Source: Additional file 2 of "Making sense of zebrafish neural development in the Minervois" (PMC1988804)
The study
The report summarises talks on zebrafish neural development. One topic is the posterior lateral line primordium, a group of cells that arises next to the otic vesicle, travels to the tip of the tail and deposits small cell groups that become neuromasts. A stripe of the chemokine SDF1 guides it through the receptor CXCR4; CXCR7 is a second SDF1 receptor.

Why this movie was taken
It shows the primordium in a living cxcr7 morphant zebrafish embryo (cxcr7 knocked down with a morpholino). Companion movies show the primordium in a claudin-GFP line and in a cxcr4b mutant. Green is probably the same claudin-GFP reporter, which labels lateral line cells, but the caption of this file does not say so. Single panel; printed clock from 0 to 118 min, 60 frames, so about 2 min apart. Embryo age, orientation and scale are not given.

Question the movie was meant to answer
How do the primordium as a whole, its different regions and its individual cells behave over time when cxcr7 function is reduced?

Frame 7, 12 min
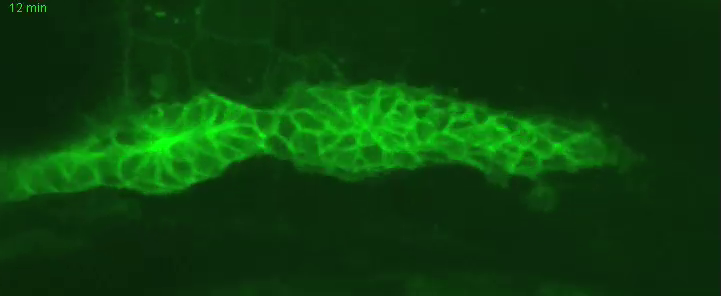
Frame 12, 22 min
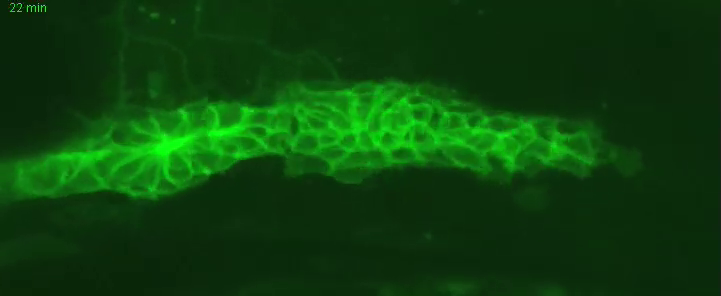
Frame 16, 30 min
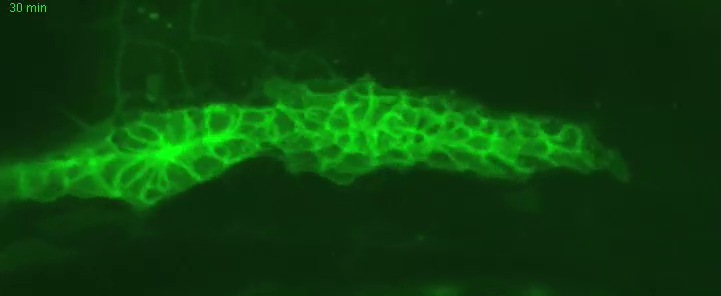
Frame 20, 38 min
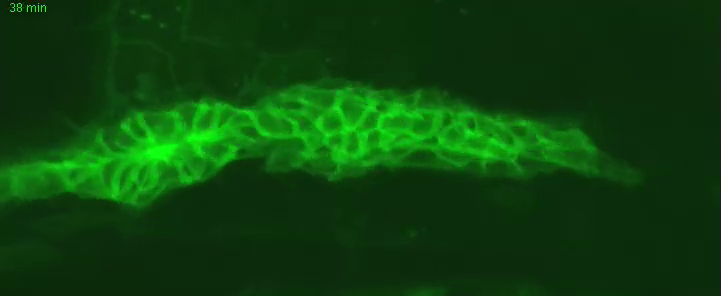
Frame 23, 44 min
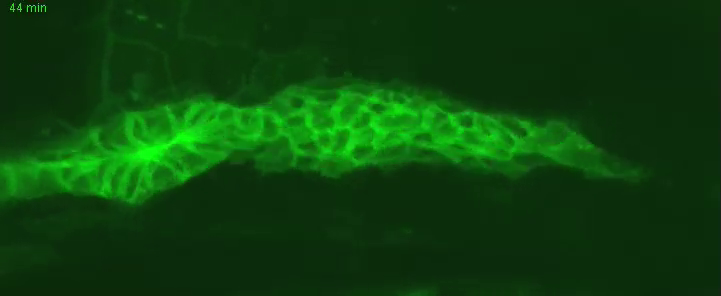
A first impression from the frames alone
Front and rear move in rough antiphase, so the group lengthens and shortens like a concertina with little net travel. Seen, by eye estimate: when the leading process reaches forward (about 30 to 62 min, and 104 to 118 min) the rear focus slips back or stays put. When the process stalls or retracts (about 14 to 30 min, and 68 to 100 min) the rear focus edges forward. The distance between them therefore rises by 60 min, falls by 100 min and rises again. The notes report each half separately but not the repeated opposition. Inference: the two ends are elastically coupled and pull against each other through the link, so forces are produced but nearly cancel, instead of one end being simply paralysed. In a wild-type group both ends should travel the same way. Fewer than two full cycles are visible, and a changing focal plane affects the dim tip most.

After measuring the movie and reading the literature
Stalled cell group stretches once, then relaxes
In one cxcr7-depleted fish embryo a nearly stalled migrating cell group stretched and partly relaxed while a thin front protrusion came and went, but the two ends could not be shown to pull against each other because the image drifted and the protrusion faded.

First the limits: this is one embryo, in projection, with under two cycles. No second cxcr7 morphant, z-stack or cut is available, so repetition, cause and force are untested.

The lateral line primordium normally crawls tailwards as one body. Here it hardly advances, and the first reader proposed that its ends move in opposition through elastic coupling.

The group does change length. Rear focus to dim tip gains 64 px over 30-62 min and loses 79 over 62-100. A thin process extends, forks and withdraws. The bright body takes part: in 12 of 12 rear/front patch pairs it lengthens by 10-17 px from 32 to 60 min and shortens by 4-14 px by 100 min. It does not lengthen again at the end in these patches, although a threshold-edge measure does.

Regular opposition is not established. A boundary above the group slides about 38 px headwards by 54 min and then almost stops; lower features move differently. Against the boundary the clearest rear slip shrinks from 22 to 3 px. Rear/tip velocity correlation falls from -0.24 to -0.34 raw to about zero. Bright rear and front correlate positively overall in 12 of 12 patch pairs (0.38-0.64). In the late fall, 37 px is one step in which the strand fades in place around a compression refresh.

Several results go the other way. Rear and tip step in opposite directions in 38 of 59 steps even after referencing, which circular shifts reach in only 0.04-0.06 of cases, uncorrected. Referenced correlation is -0.25 to -0.44 before 52 min. Bright rear and front correlate negatively in 4 of 12 pairs at 52-92 min, all with one rear box. After drift stops, the rear moves +10 and then -17 px. The late positive correlation may include internal flow, because the front patch retreats while its edge does not.

In the control all three tracked regions advance at every step, yet its length also grows by about 130 px, so lengthening alone is not special. The cxcr4b mutant was only viewed.

The source passages and Figure 4 contain no oscillation. The nearest paper opened reports start-stop migration and U-turns in an ackr3b-deficient mutant; stretching by unequal speeds is published. What remains is one stretch and partial relaxation in one stalled morphant. I give 60% to that account without regular antiphase, 18% to weak alternation and 10% to elastic antagonism. Landmark-referenced 3D tracking of several embryos would decide.

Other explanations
1. Weak real alternation of rear and dim process (about 18%). For: 38 of 59 opposed steps referenced; rear +10 then -17 px. Against: r near 0; size similar to landmark disagreement; tip trace includes fading.
2. Nothing but drift, focus and compression (about 12%). For: checks. Against: distance changes do not depend on common drift; fork and withdrawal are visible.
3. Elastic coupling with opposed, nearly cancelling forces (about 10%). For: stretch then partial shortening of the bright body. Against: no cut, strain or force data; bright ends move together overall in 12 of 12 pairs; stretch can come from unequal speeds alone.

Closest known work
Nearest opened: PMC11459259, eya1 mutants with almost no ackr3b/cxcr7b: cycles of migration and stalling, U-turns, transient splitting. Same: incoherent motion when the rear receptor is lost. Differs: whole group, not end against end.
PMC12190344 (passages): slower trailing cells stretch the primordium; tension models. Same: stretch from unequal speeds. Differs: other manipulations.
PMC1847803 (passages): cxcr7 morphants stall, sometimes round; loss of directionality proposed. Differs: no live end-to-end tracking in the parts read.
PMC5393887, PMC7688310 (passages): background. PMC13405218: search result only.
Valentin, Haas and Gilmour 2007: citation only, could not be opened; probably describes this phenotype, a lead.
Left as new: at most one stretch and partial relaxation in one stalled cxcr7 morphant.

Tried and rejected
My earlier statement that the bright ends simply do not oppose each other, and the label artefact, were too strong: narrowed after 12 patch pairs and step counts. Fixed-reference template drift hit its search limit, replaced by chained line tracking. Tip thresholds 58 and 62 agree; 66 and above lose the thin process at times. Integer patch tracking repeated sub-pixel; the tracker recovered steady motion in the control. Mid-body versus front velocity was about 0. Link minimum jumps, so not used.

